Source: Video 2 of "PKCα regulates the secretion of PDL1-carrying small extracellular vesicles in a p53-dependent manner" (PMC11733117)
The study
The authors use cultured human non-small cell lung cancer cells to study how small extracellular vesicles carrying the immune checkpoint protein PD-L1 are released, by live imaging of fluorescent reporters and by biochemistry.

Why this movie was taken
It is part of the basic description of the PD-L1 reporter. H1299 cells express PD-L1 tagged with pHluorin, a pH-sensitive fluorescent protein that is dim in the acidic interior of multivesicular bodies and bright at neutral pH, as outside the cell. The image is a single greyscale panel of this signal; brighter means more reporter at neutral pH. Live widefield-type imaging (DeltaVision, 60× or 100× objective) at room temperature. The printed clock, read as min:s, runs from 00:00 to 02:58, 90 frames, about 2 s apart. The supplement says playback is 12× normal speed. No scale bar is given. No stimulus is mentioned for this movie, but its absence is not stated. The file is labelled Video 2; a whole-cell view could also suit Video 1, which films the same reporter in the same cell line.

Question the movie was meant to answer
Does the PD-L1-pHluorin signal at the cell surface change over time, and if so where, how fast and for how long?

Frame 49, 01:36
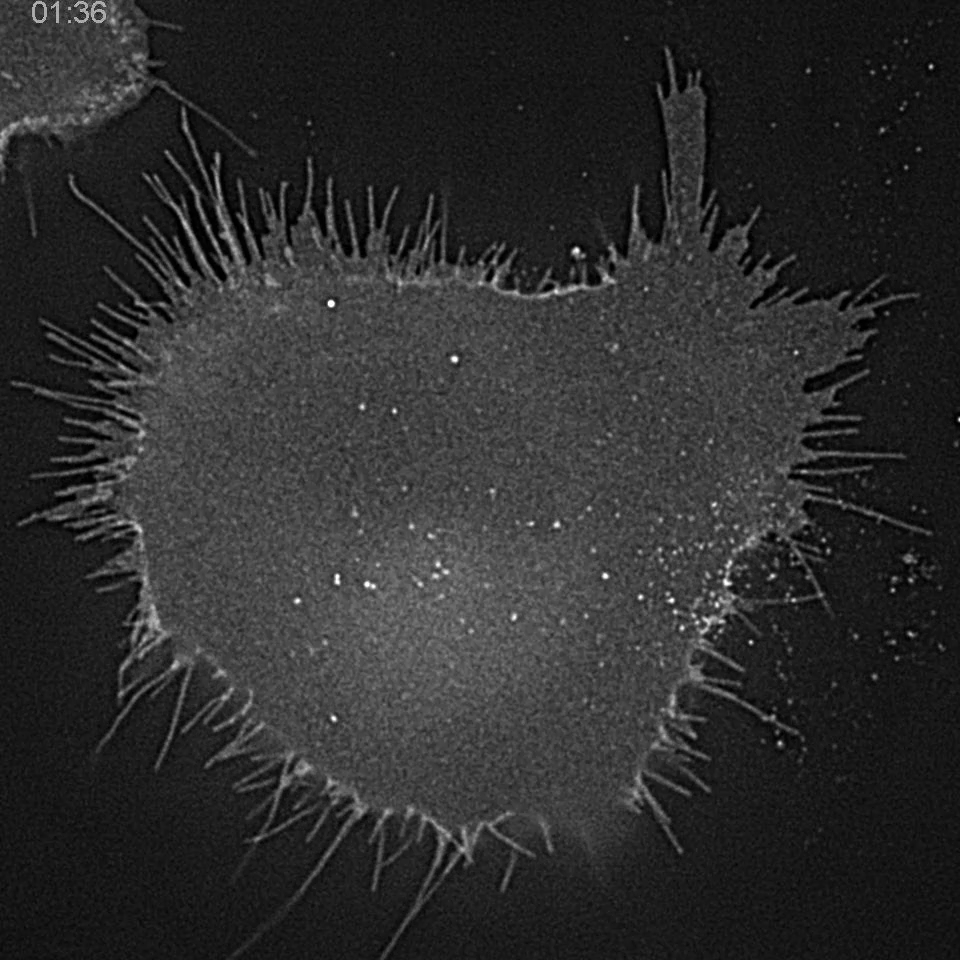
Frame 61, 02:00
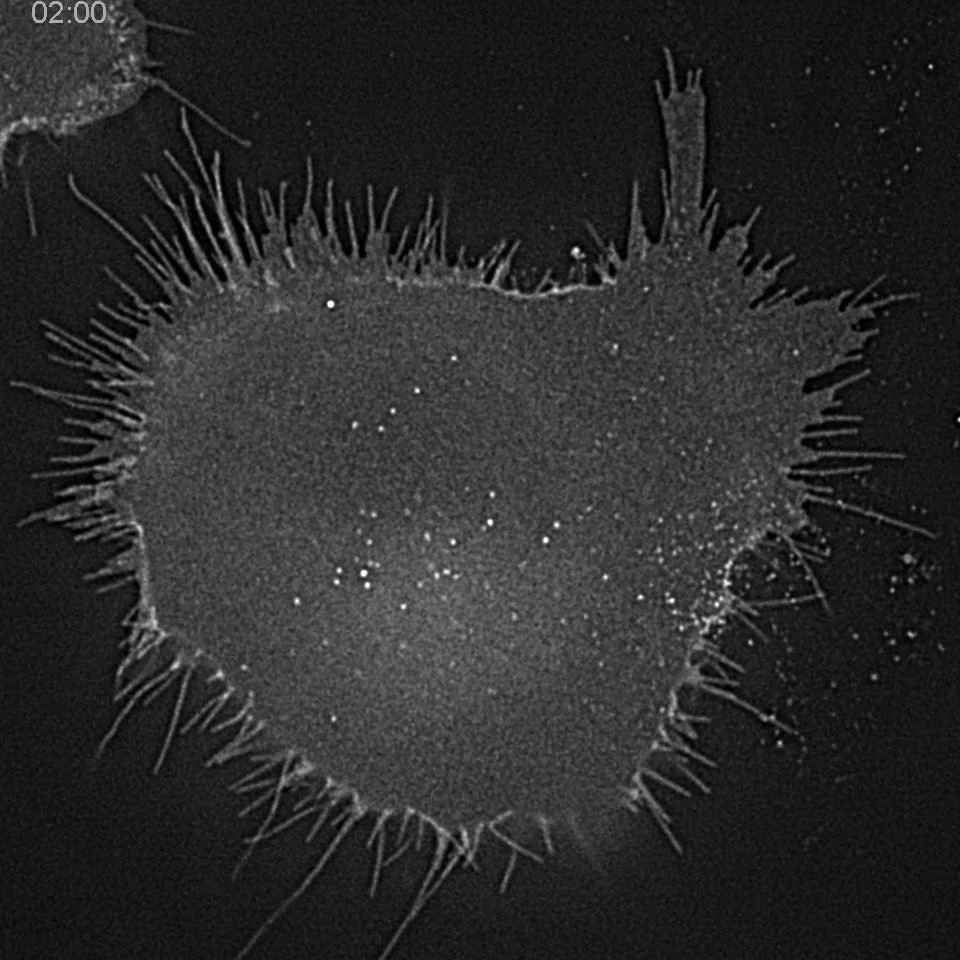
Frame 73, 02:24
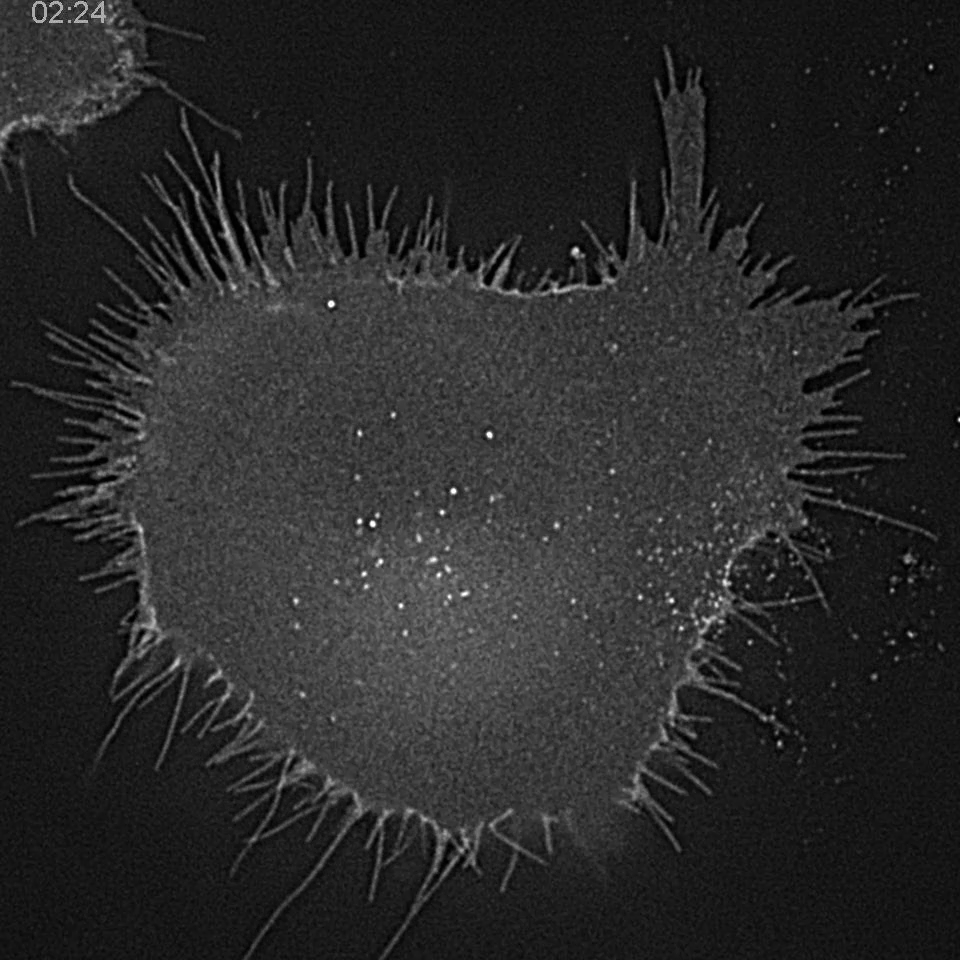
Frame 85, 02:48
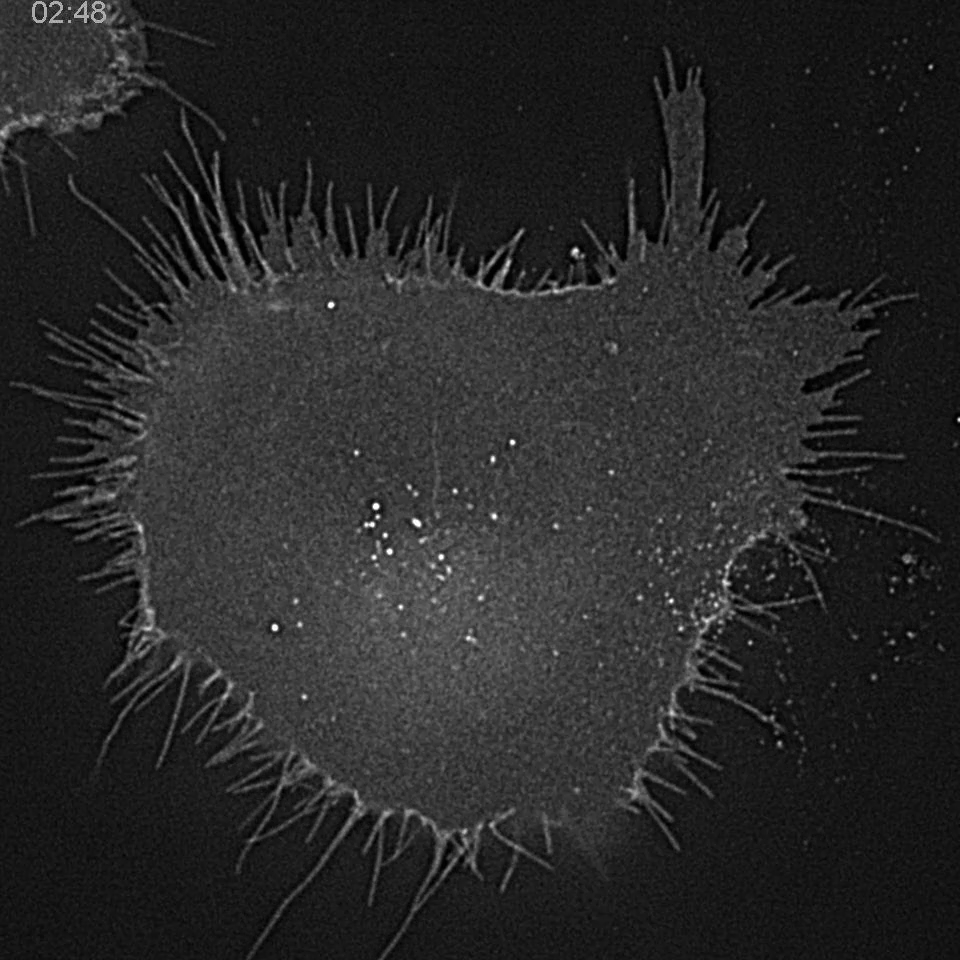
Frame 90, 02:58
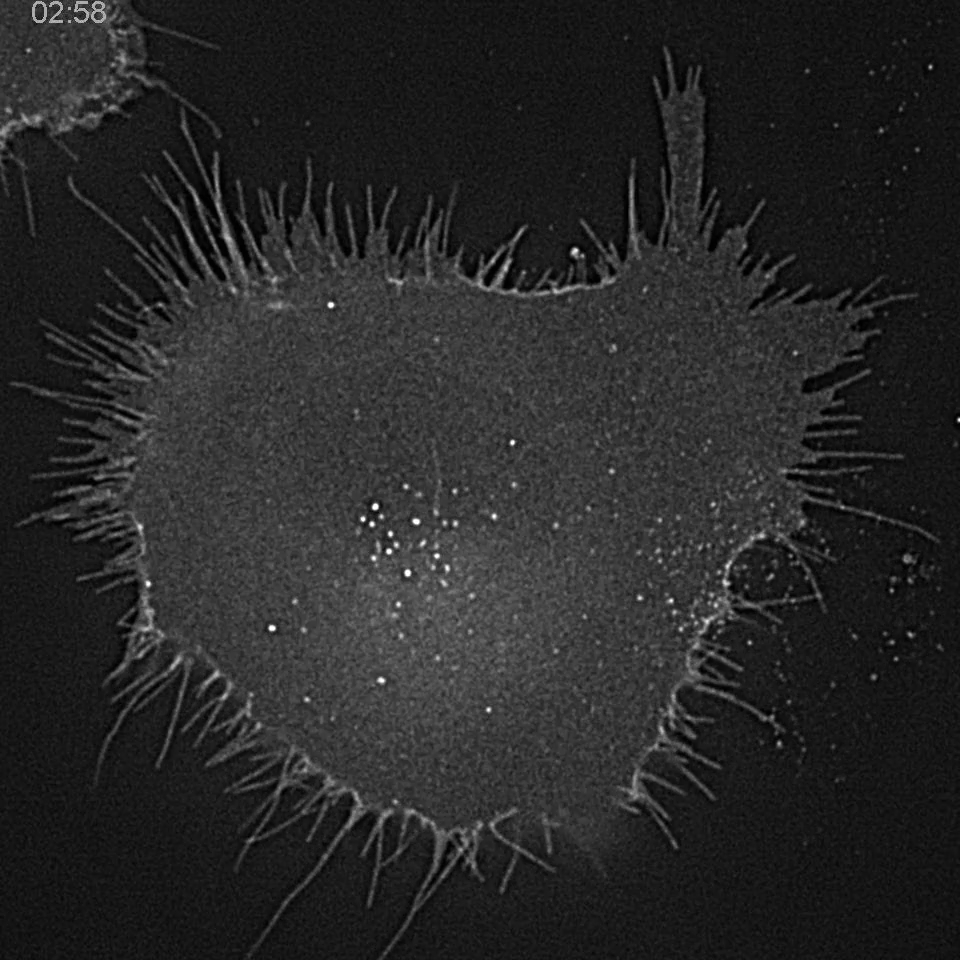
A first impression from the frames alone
A long thin PD-L1 line becomes visible along its length within about one frame interval and persists. Seen: no line is evident at 02:46; at 02:48 a faint, nearly straight line much longer than any spot is present, and it bends only slightly through 02:58. Note 8 suggests a tubule or surface fold but not why it appears so suddenly. Established: pHluorin brightens when an acidic lumen is neutralised. Inference: a tubular endosome that had just opened to the surface would light up along its whole length at once, which would be an unusual release or recycling intermediate. Fast growth of a tubule, a fold of surface membrane, or a thread coming into focus remain possible.

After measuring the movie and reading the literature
Two PD-L1 threads appear suddenly, then shorten
In two filmed lung cancer cells, one thin line carrying the immune protein PD-L1 appeared in each between pictures two seconds apart and then shortened towards a brighter part; why it appeared is not known.

What cannot be decided comes first. The first reader suggested a tubular endosome opening to the surface. That needs external acid, a second tag that ignores pH, a z-stack or faster frames. None exists in these files, so the cause is untested.

What is seen is one event in each of 2 PD-L1 cells. The reporter is dim in acid and bright at neutral pH. In Video 2 a line about 85 px long is evident from frame 85 to the end and not by eye just before. On its path the contrast is about 19-26 grey levels against a control SD of 2.6. Drift and global focus do not step at that frame. Over 10 s the upper end fades and the lower part brightens, with no clear trend in the sum although the last frame is the lowest. So the line shortens; it does not simply persist.

Video 1, another cell with the same reporter, shows a rod at frame 79. It goes from 31 to about 22 px, mostly within the first frames, as its peak rises from 38 to between 52 and 60 in most frames. If Fig. 1d shows this cell, as landmarks indicate, the rod is about 3 um long and was left unmarked in the authors' fusion map.

Some measurements count against sudden onset. A path shifted by 3 px reaches 10.8 in Video 2 at frame 83, just above the control maximum of 9.6, though controls had no such freedom. In Video 1 the summed signal had already risen at frame 78, where only a faint dot is visible. The line filter separates the Video 2 line from other structures by a modest margin. An ordinary neutral tubule growing or swinging into focus within 2 s is therefore at least as likely as sudden neutralisation. A full opening is also hard to square with signal that stays instead of spreading into the surface.

The CD63, CD81 and CD9 films gave no clear case, but the search missed a known one, so specificity for PD-L1 is not claimed.

Persistent receptor exocytosis, with recycling tubules suggested as a source, is known in neurons (PMC4217495), and tubular recycling endosomes are well known. What is left as new is two PD-L1 threads in H1299 cells that appear and then shorten, which the source text passages and Figs 1-2 do not describe. This is a small lead, best followed by sub-second two-colour imaging with brief external acid.

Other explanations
(a) An already-neutral endosomal tubule that extends or swings into focus between frames, then retracts: about 40%, now the equal or leading rival. For: many reporter spots are bright, mobile and elongated; possible precursors at Video 2 frame 83 and Video 1 frame 78; Video 1 needs only at least 1.5 um/s. Against: no partial stage caught; Video 2 would need about 8 um in 2 s if its sampling equals Video 1, which is unknown. (b) Tubule drawn in from the bright surface: about 15%; explains steady signal; nothing here separates it. (c) Surface fold, microvillus or filopodium crossing the focal layer: about 9%; against it, shortening with brightening in both events. (d) Noise, deconvolution, drift or splicing: about 1%, opposed by checks and the Video 1 event.

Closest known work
Nearest opened: PMC4217495 (passages), receptor-pHluorin 'persistent' exocytosis in neurons, cargo held at the insertion site, with recycling tubules connected to endosomes suggested as one possible source. Same: sudden signal that stays. Differs: neurons, other receptors, and no whole thread described in the passages read. Left as new: two PD-L1-pHluorin threads in H1299 cells that appear between frames and shorten; the link to exocytosis is not shown. PMC5839777 (opened): CD63-pHluorin MVB fusion, no match for 'tubul' or 'elongat'. PMC7199855 (part): Rab8/10/11 tubular endosomes in export. PMC12153565 (part): review proposing DRG2-stabilised tubules in PD-L1 traffic. PMC439782 (opened): restricted lysosome fusion, no relevant tubule match. Not opened, abstract or opening only: PMC4637876 (tubules proceed and retreat at up to several um/s, supports rival a), PMC8113518 and PMC4214196 (tubular recycling endosomes).

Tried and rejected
Whole-field line filter swamped by cell edges; a heavier version returned nothing; an interior version found the line, with only a small margin over other structures. The sudden-onset search in five films found the Video 1 rod region (8.4, window at frame 84, fifth in that film) but ranked filopodia and moving spots above the Video 2 line, so it gives no event rate and no valid negative. A check failed on a missing module. Global focus jump, drift and splice were tested and not supported. My earlier wording 'lights up along its whole length' was withdrawn because of the possible precursors.

